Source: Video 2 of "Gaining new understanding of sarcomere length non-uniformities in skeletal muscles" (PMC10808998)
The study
The authors isolate single myofibrils from rabbit psoas muscle, hold them at a fixed total length, take them through three activation-deactivation cycles by changing the bathing solution (maximal activation at pCa 4.0), and measure the length of every sarcomere in the passive and active states. Nominal average sarcomere lengths were 2.7, 3.2 or 3.6 µm.

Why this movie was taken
The text cites it as the example of deactivation, the step from the activated to the relaxed state. One myofibril is seen by phase contrast video microscopy on an inverted microscope at 20°C. It is attached to a glass needle and motor at one end and to a reinforced pair of nano-levers at the other; the frames do not label which is which. There is no fluorescent marker: A-bands appear dark and I-bands light, and sarcomere length is measured between the centres of neighbouring A-bands. The length group, cycle number, frame interval and scale are not given.

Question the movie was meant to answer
What happens to the striation pattern and to the lengths of individual sarcomeres when an activated myofibril is deactivated?

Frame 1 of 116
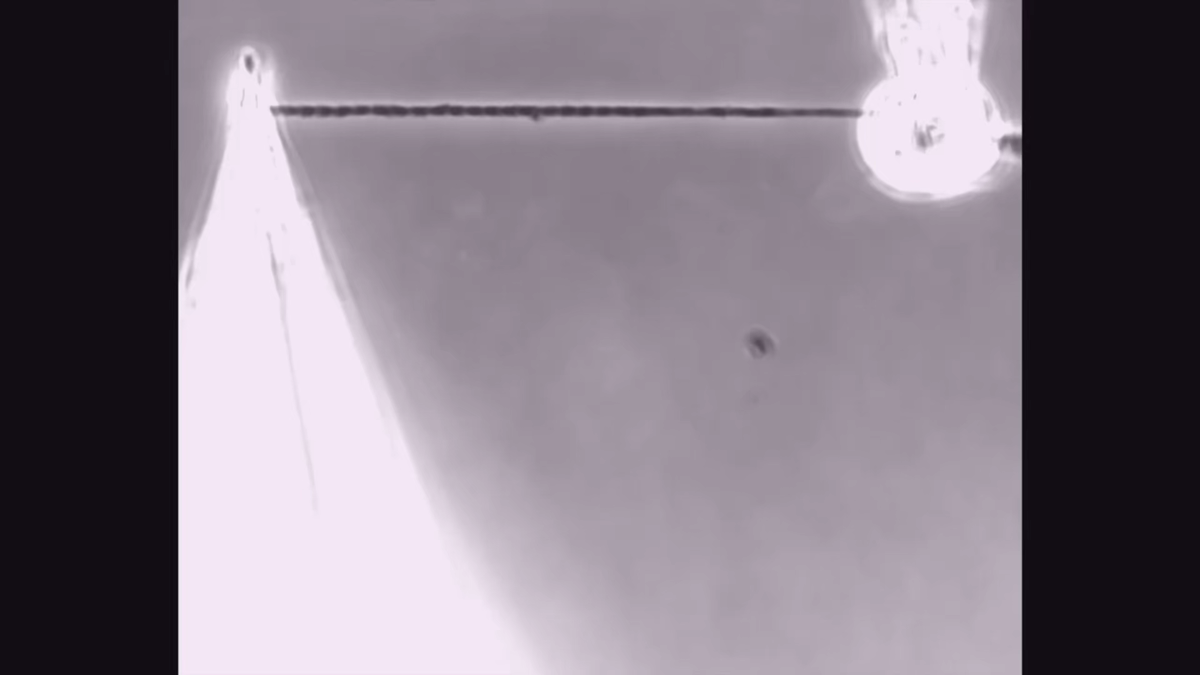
A single rabbit psoas myofibril, a chain of about 25 sarcomeres in series, is held at fixed total length between two glued ends. In each sarcomere, myosin filaments form the A-band and pull actin filaments inward from the Z-lines, while titin links the Z-lines to the myosin and carries passive tension. Without a membrane or sarcoplasmic reticulum, the myofibril takes its calcium directly from the bath: calcium on troponin lets cross-bridges cycle, and its removal switches them off. Because the ends are fixed, any sarcomere that shortens must lengthen others (or bend the compliant force sensor slightly).

The myofibril is probably activated here, though no force trace or solution marker shows it. On the needle side and just beyond the knob on its underside, the sarcomeres look shortened, with narrow but distinct I-bands. Toward the rounded holder the A-bands blur, and those that can be followed sit about a third farther apart, as expected if weaker sarcomeres there are stretched. The segment beside the holder is thinner and paler, which fits overstretch, though tilt out of focus could look similar.

One caution governs the timing. This footage matches the paper's activation clip frame for frame in reverse order, down to a speck drifting in the bath, so it is probably that activation played backwards. The states it shows are real, but their order and pace need not be those of relaxation.

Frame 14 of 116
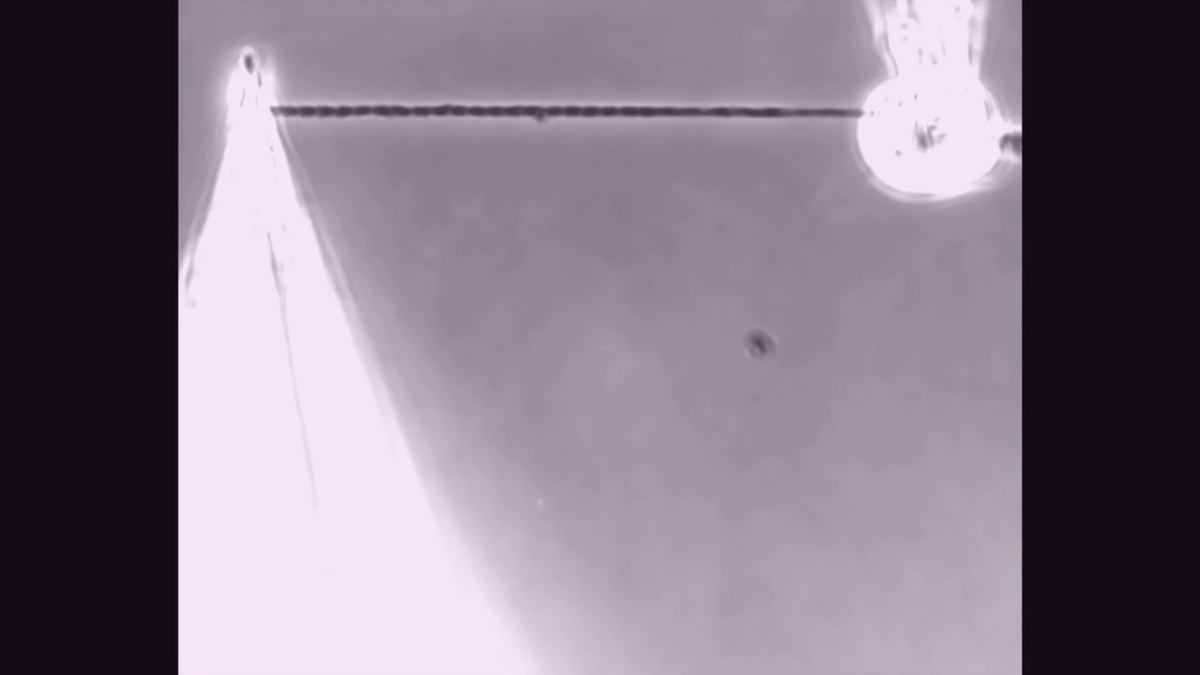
The myofibril is slowly redistributing length among its sarcomeres while its total length stays almost fixed. The knob, a natural marker, creeps toward the rounded holder by about 0.7% of the myofibril's length, with no sudden jump. Sarcomeres on the needle side lengthen by nearly 2% on average, and so do the half-dozen just beyond the knob. The shortening falls farther along: the thin segment beside the holder loses about 3% of its length and the blurred sarcomeres next to it a little. The border between lengthening and shortening sarcomeres therefore lies well beyond the knob, roughly two thirds of the way to the holder.

As played, this could be the start of relaxation, with stretched sarcomeres recoiling as the shortened ones yield. If the footage is activation reversed, the real event is the opposite: late in contraction, cross-bridges in stronger sarcomeres go on shortening them and stretch the weak group near the holder. The steady early creep fits this better than the relaxation described for other myofibrils, where sarcomeres stay nearly isometric at first and a few then give suddenly [PMC7932984].

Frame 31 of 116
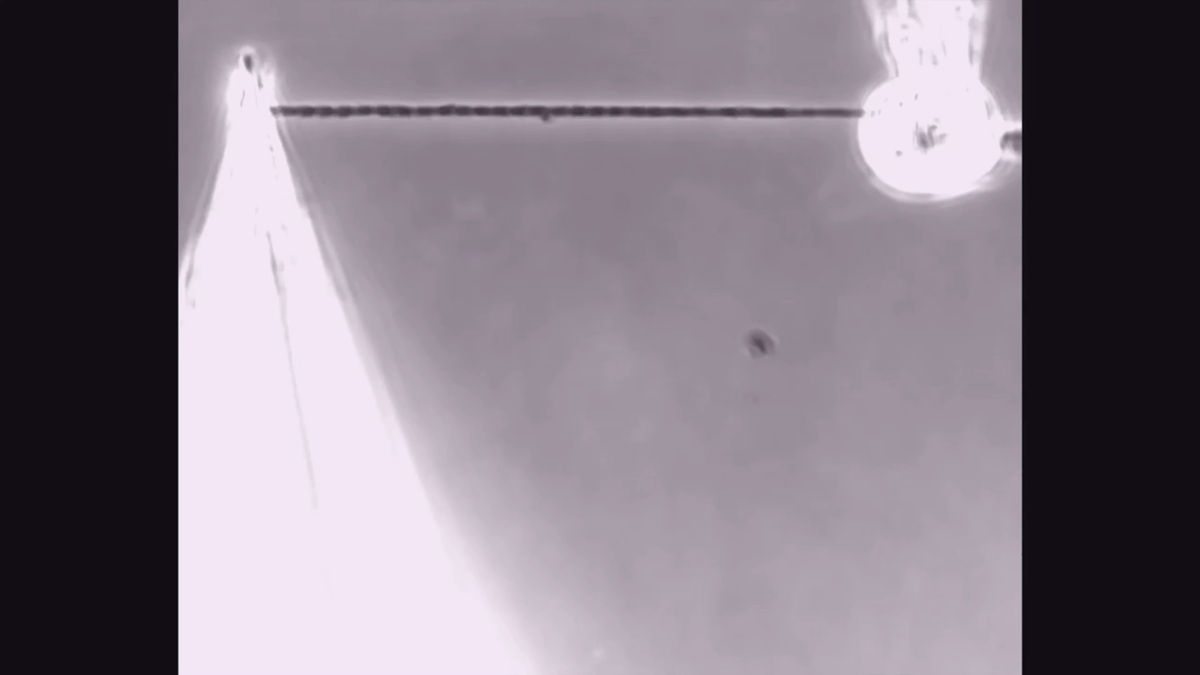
The myofibril keeps trading length at about the pace noted before, again without a sudden give. The knob creeps roughly another 1% of the myofibril's length toward the rounded holder while the attachments hardly move. Sarcomeres on the needle side lengthen by a further 2–3%, and those just beyond the knob by about 3%, so they are not merely carried along. The thin, pale segment beside the holder takes most of the opposing change and shortens by about 6%; the blurred sarcomeres next to it shorten slightly.

Strong and weak sarcomeres thus become more alike: the spread of lengths among those that can be followed has fallen by nearly half since the first frame. As played, falling cross-bridge force would let titin draw overstretched sarcomeres back. With the footage probably reversed, the more likely real process is the growth of this spread as active force builds. The holder's tiny outward drift, below 0.2% of the length so far, would then be a lever bending inward as force rises.

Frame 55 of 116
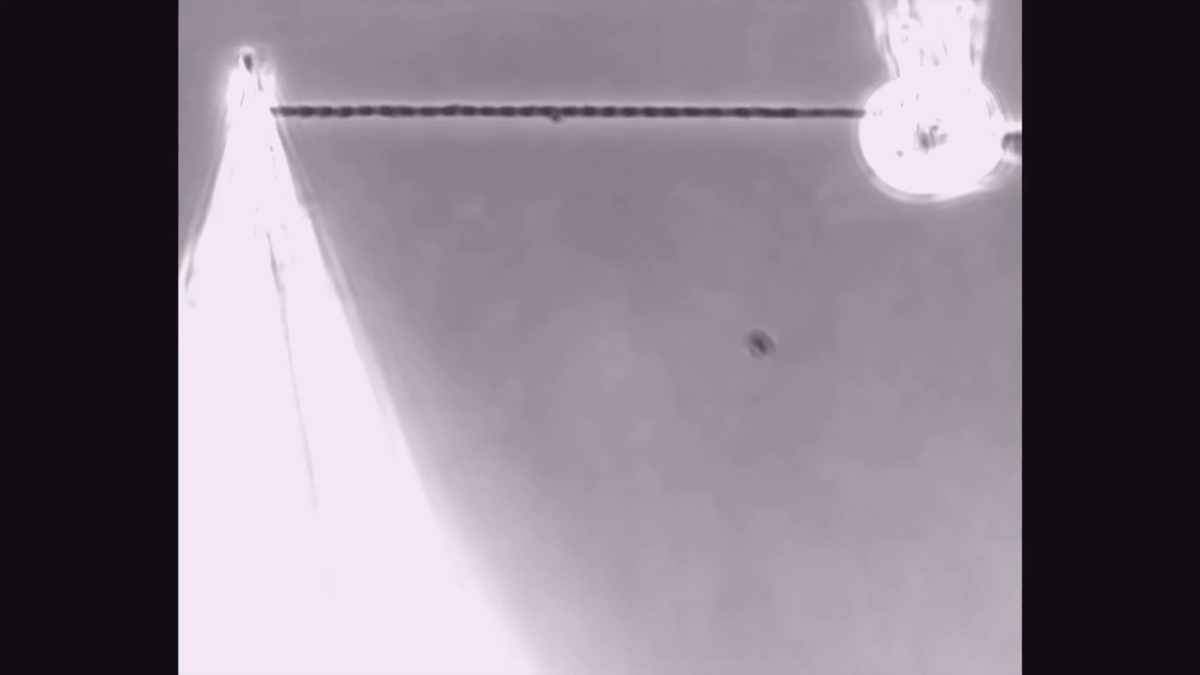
The sarcomeres are approaching a common length: the I-bands widen in those that had shortened, while the stretched ones beside the holder close up. A-bands stand out more separately through the middle of the chain and toward the holder, though the pale end segment is still poorly banded.

The knob moves toward the holder by 1.7% of the myofibril's length, somewhat faster than before. The dark stretch moves slightly farther, about 2%, and the A-bands midway between the two move most, about 2.5%. Sarcomeres up to that point therefore lengthen, by about 4–5% on average, and the shortening is concentrated in the segment between the dark stretch and the holder, which loses about 13%.

The holder has shifted outward by about 0.3% of the myofibril's length since the first frame, and this shift is gathering pace. It is probably the compliant force-sensing end, so these frames record a change of tension: falling as played, or rising if the footage is activation reversed. In the first reading, overstretched titin could supply the recoil; in the second, cross-bridges in the stronger sarcomeres do the stretching. No sarcomere gives way suddenly.

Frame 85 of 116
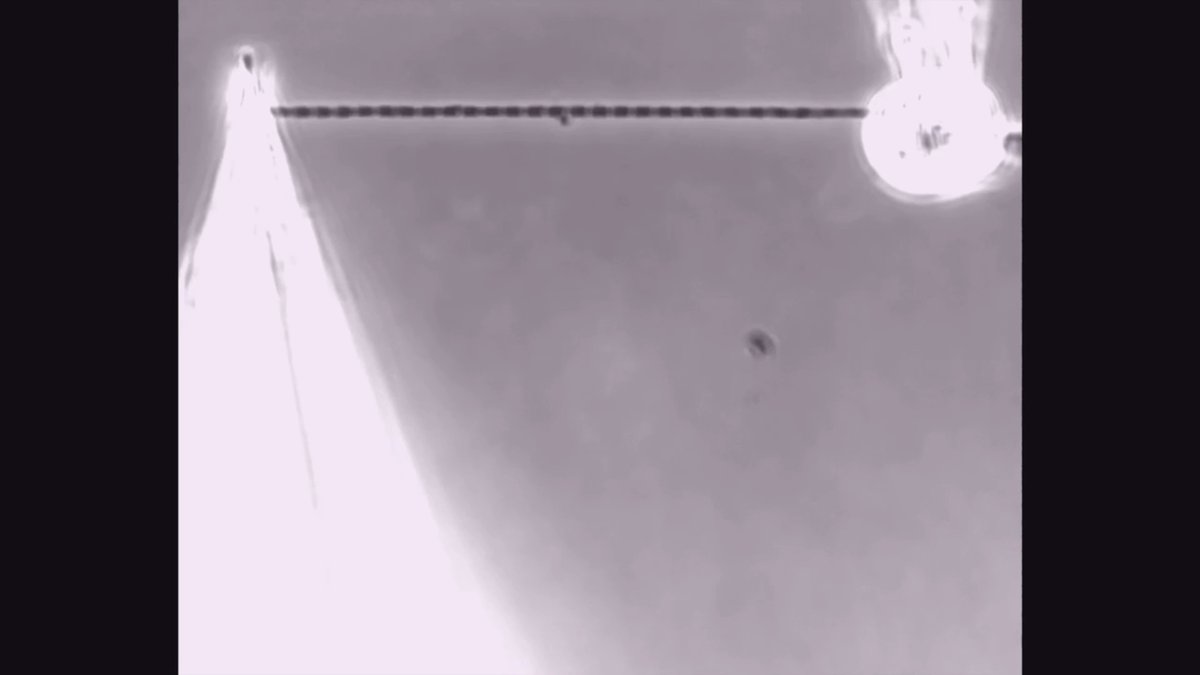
The myofibril now looks largely relaxed. A-bands and I-bands alternate fairly evenly along most of the chain, and the dark stretch near the rounded holder has opened into separate A-bands. With few cross-bridges attached, passive elastic elements, chiefly titin, probably set each sarcomere's length, so sarcomeres of similar passive stiffness rest at similar lengths.

The knob moves another 1.4% of the myofibril's length toward the holder, mostly in the first half of the interval, then slows. The segment beside the holder shortens by a further 15% or so. At the opposite end the first few A-bands slip back toward the needle by up to 0.7% of the myofibril's length, so the stretch of myofibril glued there shortens too. Both ends were therefore stretched while the middle was shortened, more strongly at the holder.

The holder moves outward by about 0.4% of the myofibril's length, its fastest shift so far, which supports its being the compliant end responding to tension. As played, tension falls and stretched ends recoil. If the footage is activation reversed, as is likely, the slowing is really the onset of contraction: from even rest, the middle sarcomeres begin to shorten and pull out both ends. No abrupt give is visible.

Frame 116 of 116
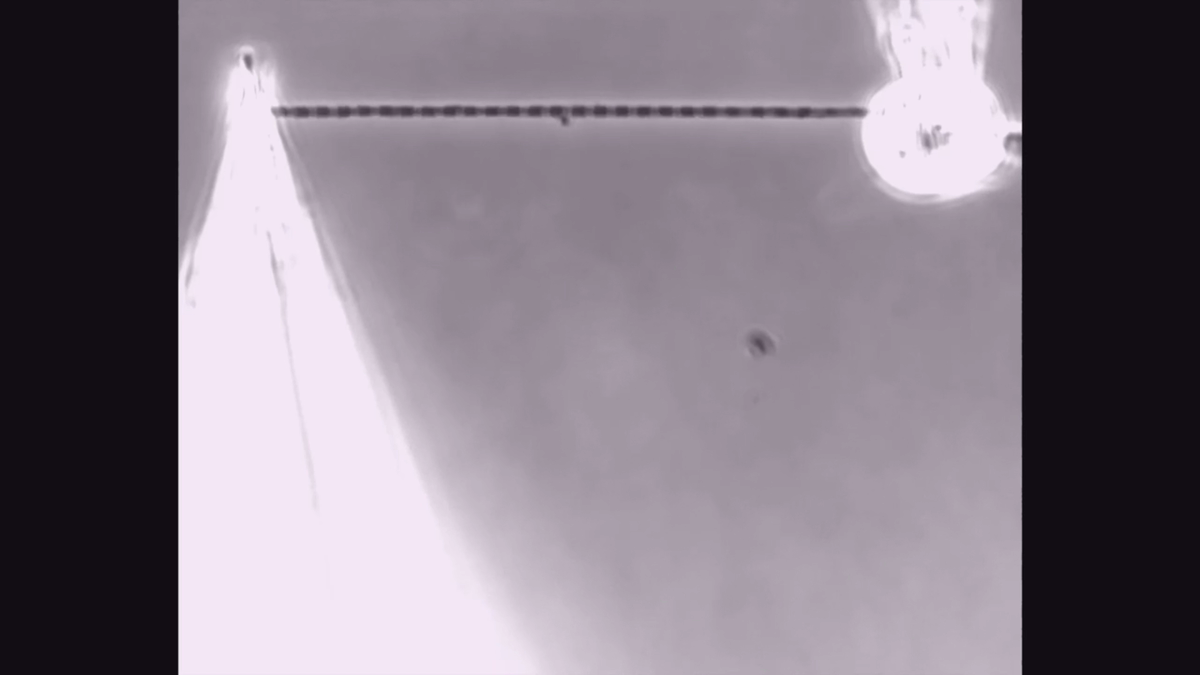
The myofibril rests in what is probably a passive balance. Its sarcomeres exchange almost no length: the knob shifts by only 0.1% of the myofibril's length and the A-bands on either side of it hold nearly still. The holder's outward shift has all but stopped too, as expected if tension is steady at its resting value. In series every sarcomere carries the same tension, so each probably sits at the length where its own titin and other passive elements match it.

A-bands and I-bands alternate regularly, and sarcomere lengths along most of the chain vary by only about 4–5%. The last two beside the holder remain roughly a fifth longer than the rest and less clearly banded. Some real length difference therefore probably persists at rest, from lower passive stiffness or damage, though tilt or the glue could blur the bands there.

If the footage is activation reversed, this quiet stretch is the rest before calcium arrives, and the end sarcomeres that are longest at rest are those that contraction stretches most. It would then describe the passive starting state, and would not show that relaxation restores it.

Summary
A myofibril held at fixed length is a chain of sarcomeres bearing the same tension. Calcium lets cross-bridges pull, so stronger sarcomeres shorten by stretching weaker ones; when calcium leaves, titin and other passive elements take over.

As played, the myofibril starts probably active: sarcomeres on the needle side and just beyond a knob on its underside are short, with narrow I-bands, while those toward the rounded holder are blurred, pale and longer. Through frames 14, 31 and 55 the short sarcomeres lengthen and the stretched ones close up. Movement slows toward frame 85, when the striations are regular, and nearly stops by frame 116. The knob travels about 5% of the myofibril's length, and A-bands farther along, about two thirds of the way to the holder, about 8%. The holder shifts outward by about 0.8% in all, fastest between frames 55 and 85, probably as a compliant lever responding to tension.

This footage is the paper's activation clip in reverse order, frame for frame, including the path of a speck in the bath. Compression marks left in it suggest that the activation clip is the original. It is therefore probably an activation played backwards; why is unknown. There is no force record, calcium readout or real time.

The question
The movie contrasts two states well. In the crowded state (frame 1), needle-side and central sarcomeres are short and those near the holder long. In the regular state (frame 116), the former are 15–20% longer on average and the segment beside the holder about a third shorter. Spread among the sarcomeres that can be followed best falls from about 11% to 4%. Exchange is gradual, without visible popping.

It does not show independently how deactivation proceeds. Its order, pace and smoothness are probably those of activation reversed, and it cannot show whether relaxation returns sarcomeres to their earlier lengths, since the mirror match makes the return look perfect. Blurred early A-bands near the holder leave lengths there approximate. The roles of titin and cross-bridges are inferred.

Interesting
1. Stretched sarcomeres cluster at the ends, strongly beside the holder and slightly beside the needle, and the last two near the holder are already about a fifth longer in the regular state. Longer resting sarcomeres, or ones damaged by glue, may be the weak ones. The pattern is fairly certain, its cause unknown. Swapping ends and comparing all three cycles would separate these.

2. Read in the activation direction, sarcomeres near the holder keep stretching and the lever keeps bending slowly after the faster onset. Length differences may thus go on growing while force creeps up. Confidence is moderate, because the lever shift is small and uncalibrated. Synchronised force recording with a solution-change marker would test this.

3. In other myofibrils, relaxation begins nearly isometric and then a few sarcomeres suddenly give [PMC7932984]. The absence of a give here is not evidence against that, since the clip is probably not a relaxation. An original, time-stamped recording of the deactivation at high frame rate would show whether relaxation retraces activation or takes a different route.

